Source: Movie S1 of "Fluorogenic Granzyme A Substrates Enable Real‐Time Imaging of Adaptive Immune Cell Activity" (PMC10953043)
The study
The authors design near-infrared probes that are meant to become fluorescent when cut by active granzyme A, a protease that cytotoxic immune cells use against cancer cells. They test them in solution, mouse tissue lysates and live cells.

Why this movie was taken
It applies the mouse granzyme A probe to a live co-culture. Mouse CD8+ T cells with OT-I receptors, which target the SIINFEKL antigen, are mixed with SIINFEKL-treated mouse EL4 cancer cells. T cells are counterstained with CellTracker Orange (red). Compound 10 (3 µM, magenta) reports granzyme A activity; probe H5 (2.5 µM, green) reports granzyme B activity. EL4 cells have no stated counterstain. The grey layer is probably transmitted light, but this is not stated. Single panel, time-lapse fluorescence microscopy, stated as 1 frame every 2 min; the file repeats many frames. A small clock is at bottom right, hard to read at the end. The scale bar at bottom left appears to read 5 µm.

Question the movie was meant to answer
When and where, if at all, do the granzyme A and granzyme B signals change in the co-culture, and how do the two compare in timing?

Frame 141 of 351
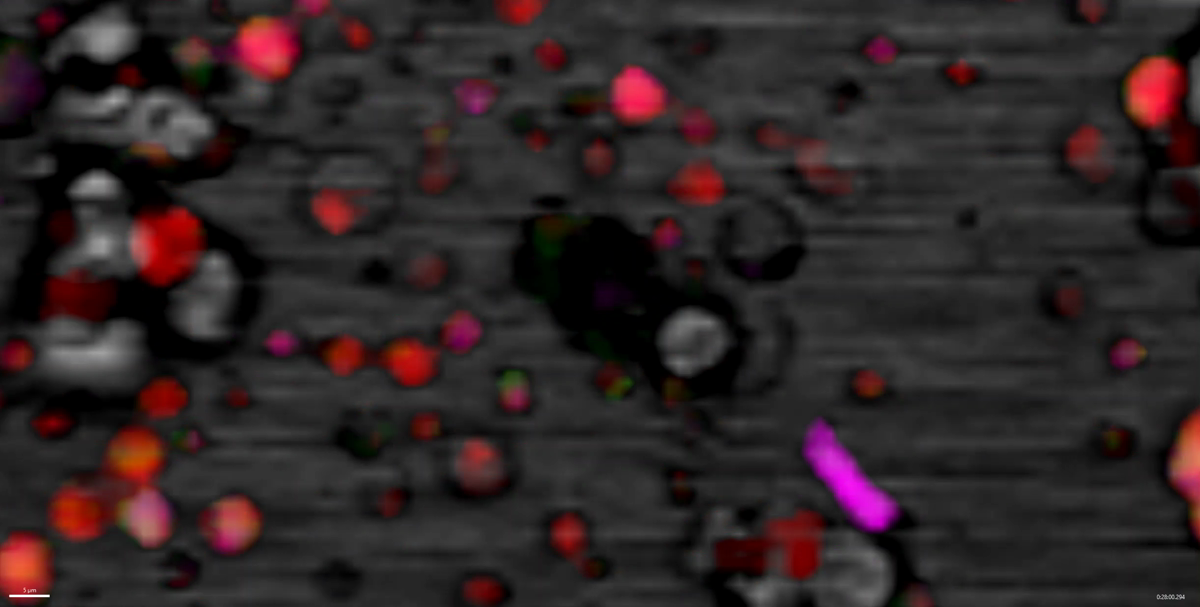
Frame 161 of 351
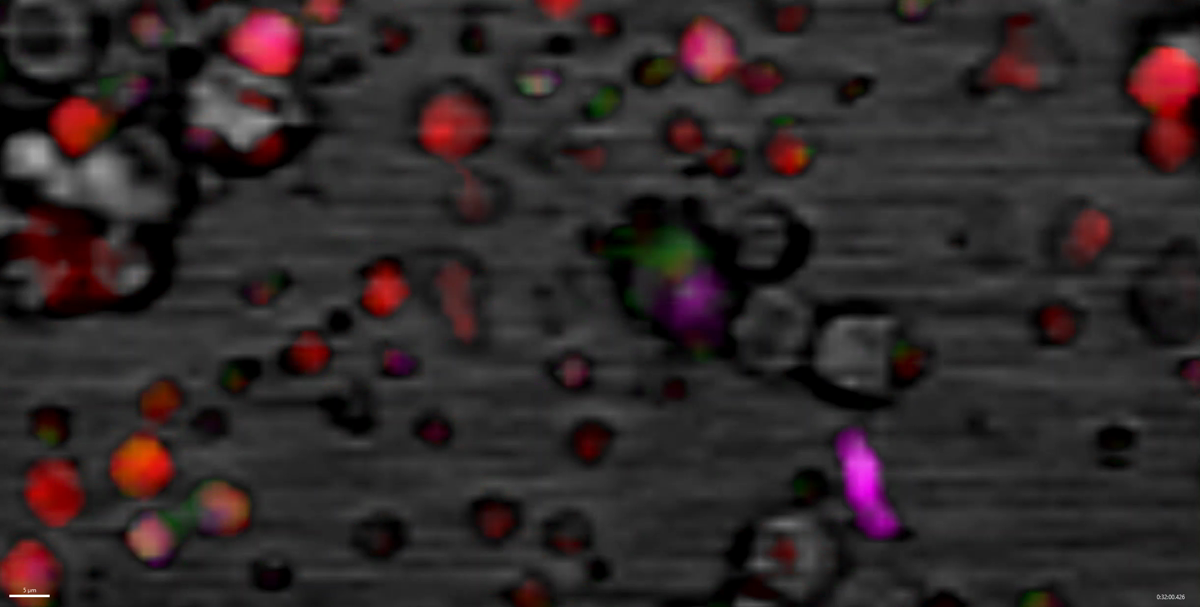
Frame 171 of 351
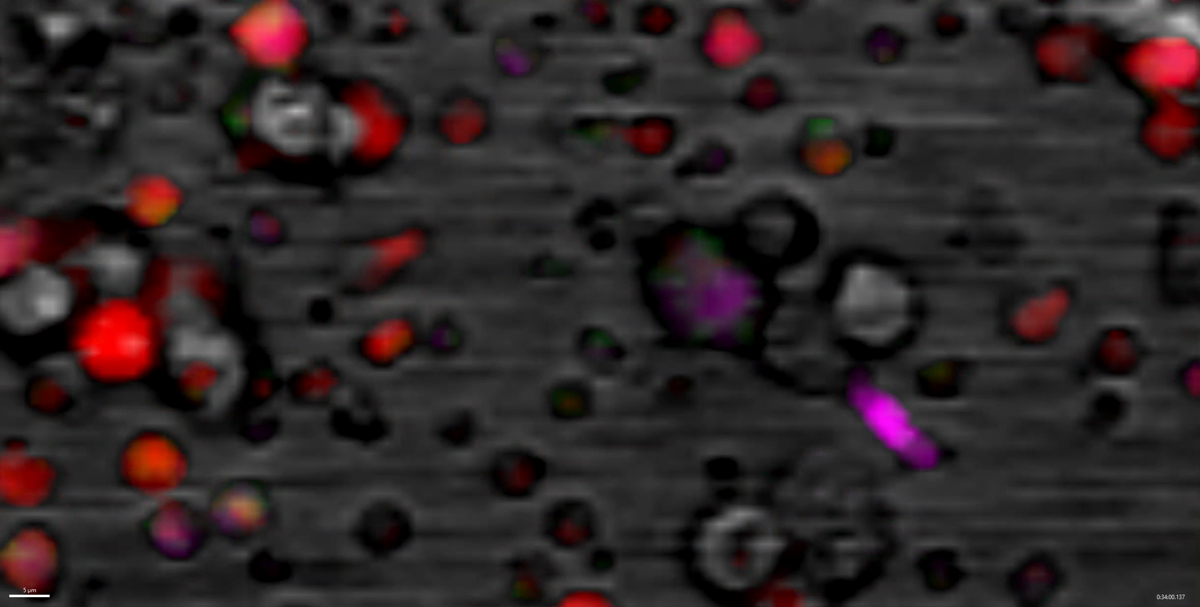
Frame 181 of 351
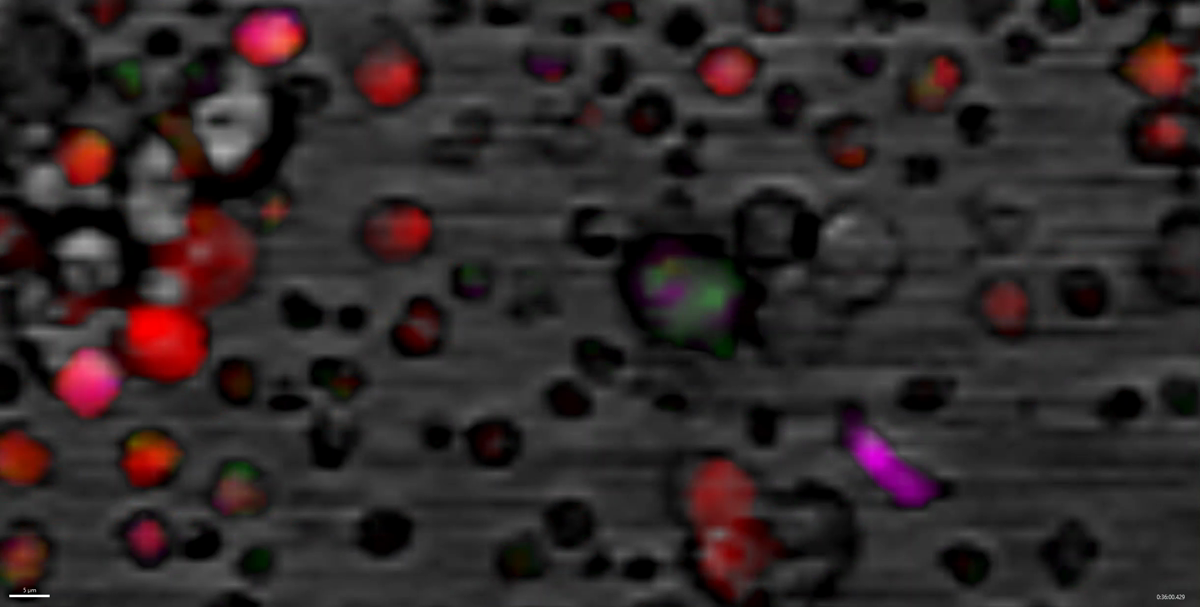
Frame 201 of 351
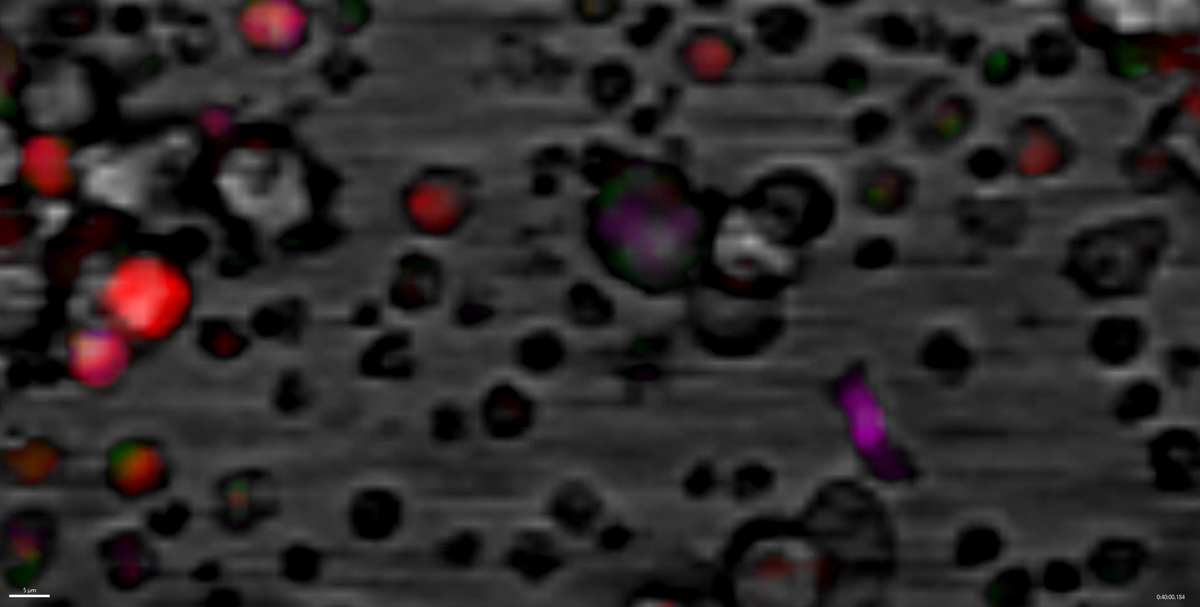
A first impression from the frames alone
The target's darkness, apparent size and probe signal switch together, and the loss at 60 min restores its early state. Seen: before about 28 min the target is nearly black in the grey layer, large and poor in both probes. Over 28 to 36 min it becomes paler and signal-rich. At 60 min (frame 301) the body at that site is again black, larger and nearly signal-free, and by 62 min the pale, signal-rich state is back. Inference: such a reversible switch suggests that the shared step at 30 min depends partly on the optical section or on which of two stacked cells is in view, not only on cleavage. Retained cleavage products should not vanish and return within two intervals. An alternative is two different cells, one dark and probe-negative, one probe-positive, exchanging places. This bears directly on the question because the shared step is the main timing evidence.

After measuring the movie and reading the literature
Target cell's probe light vanishes then returns
In the one attacked cell of this film, both protease signals are high in 20 of 21 pictures from 30 minutes on but nearly vanish at 60 minutes, probably because the cell briefly left the imaged layer, so brightness alone cannot time the protease burst precisely.

The test that would settle this, a z-stack of a labelled cancer cell, does not exist. Everything below concerns one target cell in one movie of 36 images.

The authors ask when two killing proteases become active in an attacked cancer cell. The first reader saw that the cell seems to flip from black and silent to pale and glowing, and once flips back. Cleaved dye should stay lit, so a reversal would weaken the timing.

The reversal is seen. Both signals are low for 14 min, uneven to 28 min, and high in 20 of 21 images from 30 min. The exception, 60 min, keeps 9.6% and 8.2% of its neighbours' signal; by 62 min both are back. Both also dip at 28 min, just before the step.

Two parts of the description fail. The paleness is mainly magenta and green adding to white: colour textures match at 0.97-1.00 in 8 of 8 control cells but only -0.25 to 0.53 in the target (29 of 29 images). Apparent size does not switch: the outline shrinks slowly by about 11%.

The cause is untested. Other objects are normal at 60 min, excluding a whole-image channel fault, and dark small bodies are unchanged, arguing against whole-field refocus. Faint signal persists in the black body, beside the same rod and red clump as the lit cell 2 min later. A second probe-positive object, the rod, also fades to 2.5% and recovers, and brightens five-fold just as the target drops ten-fold. I infer that the cell briefly left the imaged layer (about 0.62). Against this, the rod stays bright when the target returns, and sideways jumps of 71-90 px at 58, 62 and 66 min brought no loss, while the 28 min dip came with only 19 px. A swap of two cells remains possible (0.15).

The paper's claim is weakened, not overturned. Sustained signal favours a genuine increase, but the abrupt step is exaggerated: 30 min exceeds 28 min by 6.4-fold (magenta) and 4.3-fold (green), and 26 min by only 2.7 and 2.9. CellTracker red, which needs no granzyme, also rises seven-fold across the field between 14 and 26 min, so cell arrival or depth was changing.

The paper says 'almost simultaneous bursts' and plots no trace. Figure 6d matches 16, 22, 26, 30 and 34 min, omitting 24, 28 and 60. The nearest study, the H5 paper, reports a gradual rise in the same cell system; intermittent focus loss of motile immune cells is well known. What remains is a caution about one movie, not new biology.

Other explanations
1. Two cells, one dark and one lit, swap places: about 0.15. For: jump of 78 px, touching neighbours, no EL4 label. Against: residual magenta and green in the 60 min body and its place beside the same rod and red clump. However, faint signal was also present in the early dark state, so the residue does not exclude a weakly positive second cell.

2. Overlying cell or debris shadows the target: about 0.1. For: bright refractile material beside it only at 60 min. Against: an equal ten-fold loss of a green and a near-infrared dye.

3. Local display, masking or denoising fault in processing: about 0.08. Against: other objects in the same image are normal. Untestable without raw data.

4. Real reversible loss of both products in the cell: about 0.05. Both chemically different dyes would have to go and return within 4 min.

5. Separate question - the 30 min rise is itself wholly optical: about 0.3. For: CellTracker red, which needs no granzyme, rises across the field from 924 (14 min) to 6670 (26 min) and falls to 2321 (40 min); dark small bodies rise from 10.9% at 28 min to 18.6% at 42 min; the rod peaks at 26-28 min. T-cell arrival could also give the red rise. Against: target signal stays high in 20 of 21 images after red and rod have faded.

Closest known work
Nearest: PMC9061857 (opened; probe H5 paper). Same OT-I / SIINFEKL-EL4 system with CellTracker Orange and H5; H5 signal in targets increases gradually as synapses form and later joins Sytox Blue. Differs: no granzyme A probe; no reversible loss described in the passages read. Its movies were not examined.

PMC11520405 (opened; PostFocus): intermittent out-of-focus events are called a major challenge for motile immune cells and a source of analysis errors. Same kind of nuisance; differs: label-free phase contrast, not a confocal protease probe.

PMC6092488 (opened): two protease reporters per target, with autofocus and nuclear/cytosolic normalisation; notes that suspension targets are a limitation, for reading death morphology.

PMC10487497 (opened): granzyme B reporter with signal lasting days; supports persistence, but is a protein reporter rather than a peptide dye.

PMC10108010 (opened): international edition of the source, same sentence and caption.

What is left as new: only the specific caution that this movie's single target loses and regains both signals, which the paper does not mention.

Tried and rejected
- Automatic tracking lost the target after 30 min; discarded and replaced by hand-set centres with fixed circles. Centres are therefore approximate; robustness was tested for 6 images.
- Clipped channel differences understate both probes where they overlap to white; whole-channel sums used instead. These include any grey leaking into the circle.
- Phase correlation gave unreliable shifts because cells move independently; not used as proof of no drift.
- Displacement as a predictor of loss: came out negative.
- Adding real grey texture to the target raised the correlation only modestly at 0.3x, so a small grey contribution is not excluded.
- An automated rod tracker missed it at 6 min (35 of 36 images found).
- A rise of magenta before green was considered and dropped: 1 image for it, 1 against.
- Z-stack, raw channels and second movie: not available.

